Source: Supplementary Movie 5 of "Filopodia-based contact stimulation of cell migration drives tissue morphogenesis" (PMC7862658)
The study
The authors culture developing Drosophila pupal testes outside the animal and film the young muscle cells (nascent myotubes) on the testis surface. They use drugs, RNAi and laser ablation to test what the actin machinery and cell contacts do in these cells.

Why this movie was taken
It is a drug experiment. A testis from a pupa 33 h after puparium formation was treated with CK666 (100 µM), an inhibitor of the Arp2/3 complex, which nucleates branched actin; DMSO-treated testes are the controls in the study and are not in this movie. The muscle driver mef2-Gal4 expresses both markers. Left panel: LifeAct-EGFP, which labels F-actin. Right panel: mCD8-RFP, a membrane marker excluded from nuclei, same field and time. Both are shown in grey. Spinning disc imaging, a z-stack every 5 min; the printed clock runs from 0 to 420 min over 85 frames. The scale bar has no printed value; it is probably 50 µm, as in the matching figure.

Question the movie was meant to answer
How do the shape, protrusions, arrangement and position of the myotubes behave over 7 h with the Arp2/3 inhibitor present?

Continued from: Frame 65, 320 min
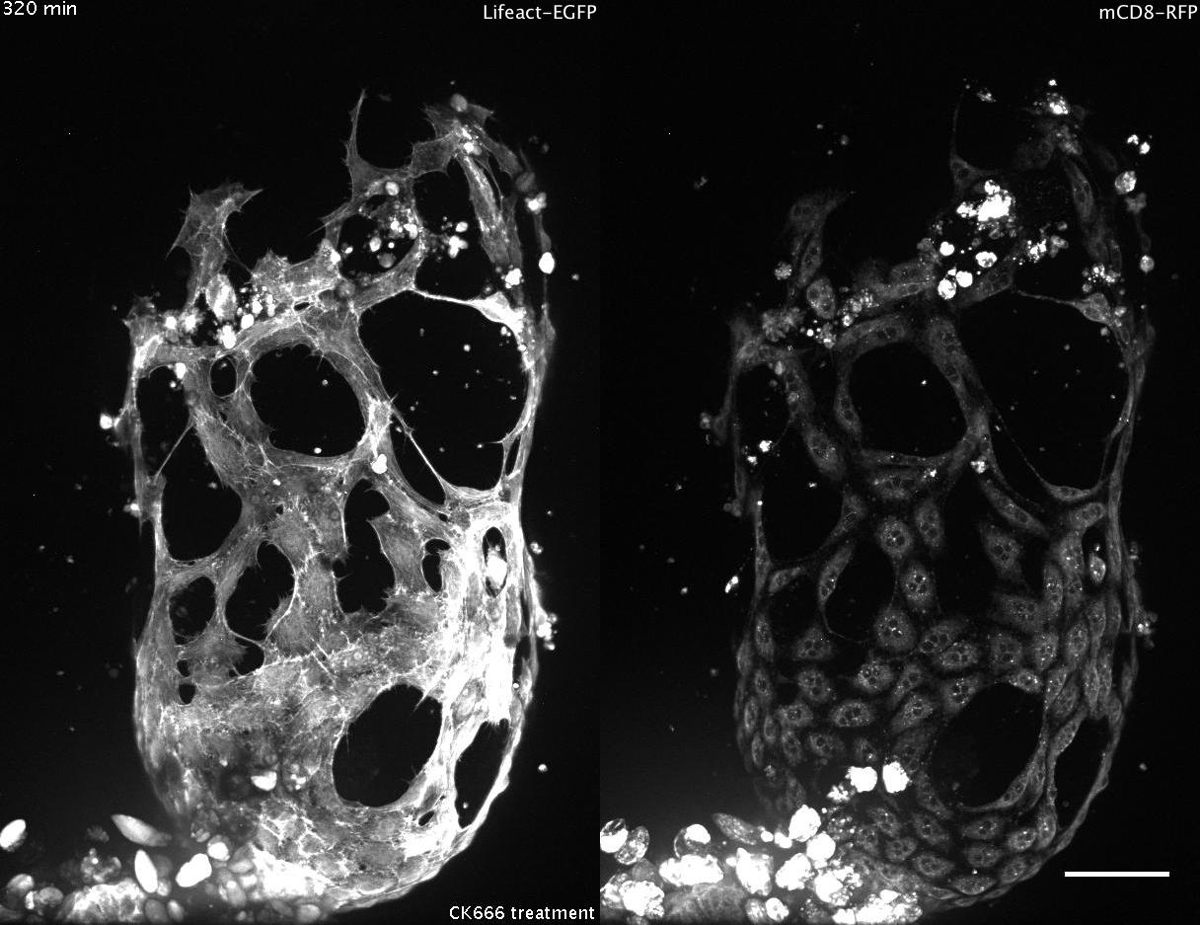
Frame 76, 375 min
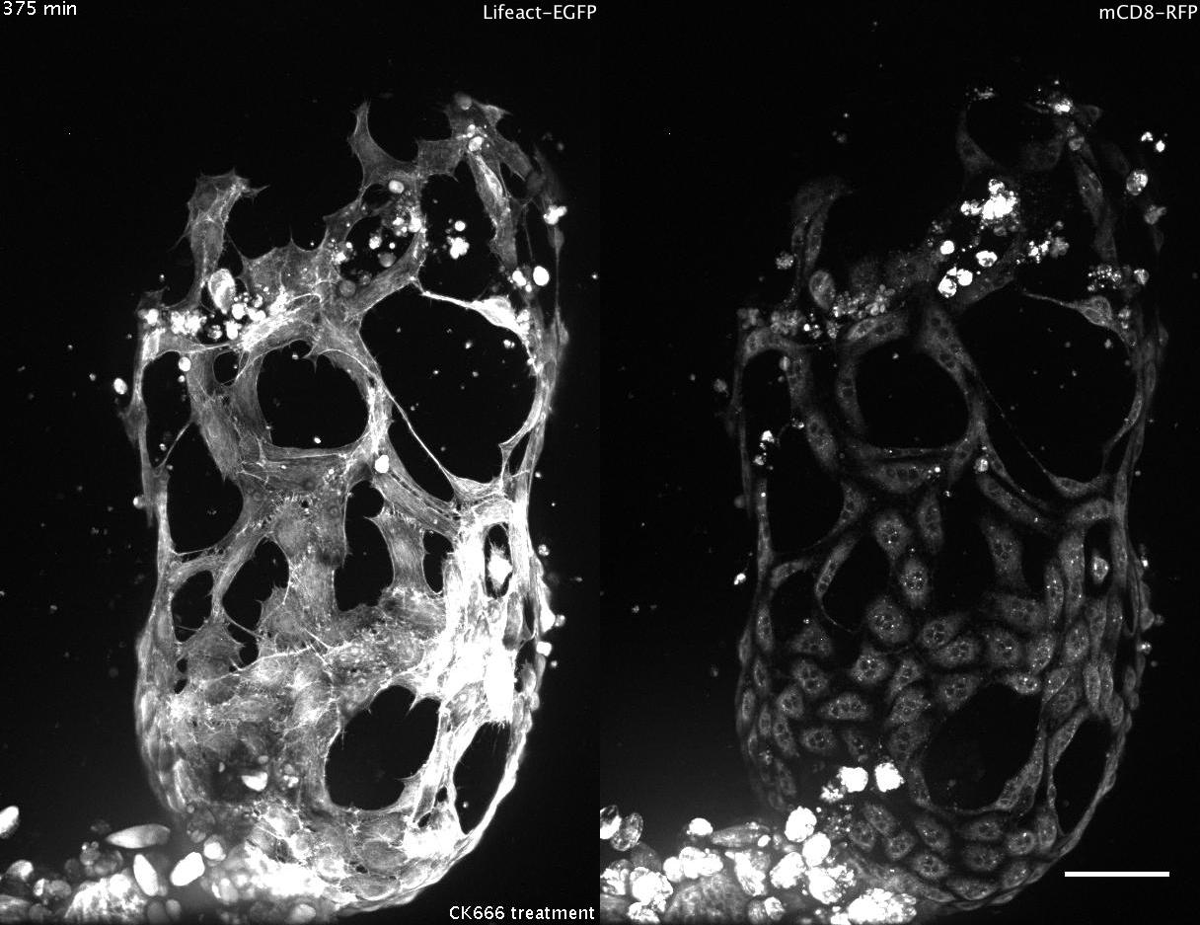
The myotubes keep a nearly stable net and still change shape locally. At the leading flank, the thin tipward point thickens as mCD8-RFP-labelled cell body fills in behind it, but its tip gains almost nothing. Within the sheet, the spiky cell on the rim of the longest mid-sheet hole spreads further into it, and that hole shrinks by about a sixth. Cells can therefore follow a protrusion, contrary to the failure seen earlier in the central hole. On the broad front, a fan of spikes beside the column widens while the column slims, and the corner cell draws in further. These exchanges still do not join into an advancing front.

Behind the front, the small opening at the corner of the central hole shrinks slightly further. The thread beside the large flank hole lengthens and separates from its neighbouring strand, enlarging the opening between them, probably under continuing tension.

The column's free end still has not rejoined the hub, and the flank, central and basal holes persist. Continued spiking and reshaping argue against general loss of viability, but without controls here the drug's share stays uncertain.

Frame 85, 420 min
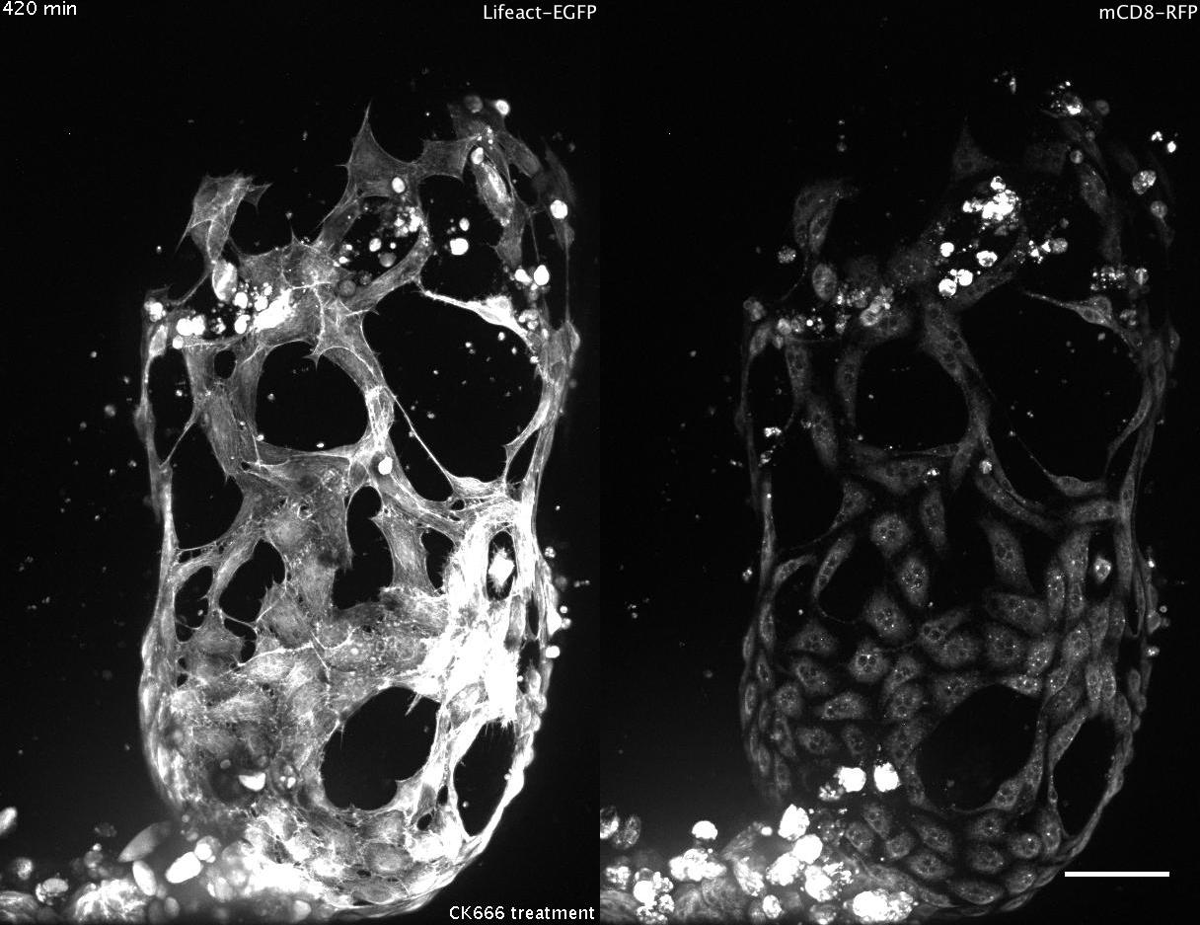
The myotubes end the movie as a nearly stable, still-active net, with its widest holes unfilled. The clearest change is at the leading flank, where the cell that had begun filling in behind its thin point spreads into a broad, spiky triangle. mCD8-RFP-labelled cell body follows, though the tip gains little ground. This strengthens the idea that these cells can still spread locally, and the mid-sheet holes agree: both keep shrinking by about a tenth. Nearby, the column on the broad front keeps its spiky head while its stalk narrows further, and the fan beside it flattens, so reaching remains uncoordinated.

The central, flank and basal holes hold their size, and the hub still has not rejoined the free column end, consistent with tension balanced by attachment.

Over 7 h, myotubes in CK666 kept LifeAct-rich spikes and many contacts, but lost an even arrangement and made little collective advance. Probably unbranched actin supports probing and holding, while reduced Arp2/3 activity makes spreading and filling of wide holes slow and patchy rather than impossible; matched control testes must test that.

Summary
Nascent myotubes build the testis muscle coat by spreading as a connected sheet, balancing protrusion and matrix grip against contraction and cell contacts. At 0 min, broad, mostly multinucleate cells covered much of the testis, with small gaps and many LifeAct-labelled spikes. Within 25 min, cells gathered into clumps and strands while gaps widened. By 70 min, the sheet was a net with smooth, rounded holes, consistent with tension across persisting contacts; opening then spread tipward and at the base until about 200–210 min, when holes made up roughly a third of the outlined sheet, up from about a tenth.

After that the net held nearly steady. Front groups reached tipward, gaining most of their ground by 210 min, but narrow stalks and unfilled spaces lay behind them. Contacts kept changing: a cell column parted from the hub by about 175 min and never securely rejoined, while small basal and front gaps closed or narrowed through 320 min. At 375–420 min, one leading-flank cell still spread into a broad triangle. Probably unbranched actin supports probing and contact, while reduced Arp2/3 activity limits spreading.

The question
The movie answers partly. Myotubes changed from broad cells to narrow strands and clumps, most clearly between 0, 25 and 70 min. Spikes persisted throughout, so CK666 did not abolish protrusion. An initially near-continuous sheet became a net whose central, flank and basal holes persisted to 420 min, although small gaps and the long mid-sheet holes shrank. Some front groups moved tipward, but the cells did not advance as an even sheet, and the area they covered did not grow overall. In the study's untreated testes (Supplementary Movie 1), the sheets kept or closed their gaps over the same time, so a widening net is not the usual outcome in culture. In its Arp3 RNAi testis (Supplementary Movie 6), however, gaps also closed and no such net formed. The net therefore cannot be assigned to Arp2/3 loss alone: sudden versus long-term loss, incomplete knockdown, stage, drug side effects or one fragile sample could explain the difference. There is no DMSO control, pre-drug period or washout here, and myosin, adhesions and Arp2/3 activity are unlabelled.

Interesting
1. Starting size did not decide which holes closed. The long mid-sheet hole, among the largest at 75 min, lost about two thirds of its area by 420 min as a rim cell spread into it, while the initially small central hole grew about fivefold between 70 and 320 min. Rim tension, crowding or position may matter more. I am confident of the pattern, less so of its cause. Laser-cut holes of equal size at different positions, with myosin inhibited or not, could test this.

2. LifeAct brightened in the basal flank block from early on, about doubling by 320 min and then saturating, without a matching mCD8-RFP rise. The basal centre brightened later too, and LifeAct also rose in the Arp3 RNAi testis, so reporter accumulation is a likely part. Actin bundling under load or cell stacking could add to it in the flank. Phalloidin staining, a cytosolic reference and myosin imaging could separate these.

3. The leading-flank cell spread broadly only late, at 375–420 min. It may have adapted through other actin regulators, lost tension from neighbours, or escaped full inhibition. The spreading is clear, and the mid-sheet rim cell is a second example. Fresh drug, washout, Arp2/3 knockdown and bridge ablation could distinguish these possibilities.

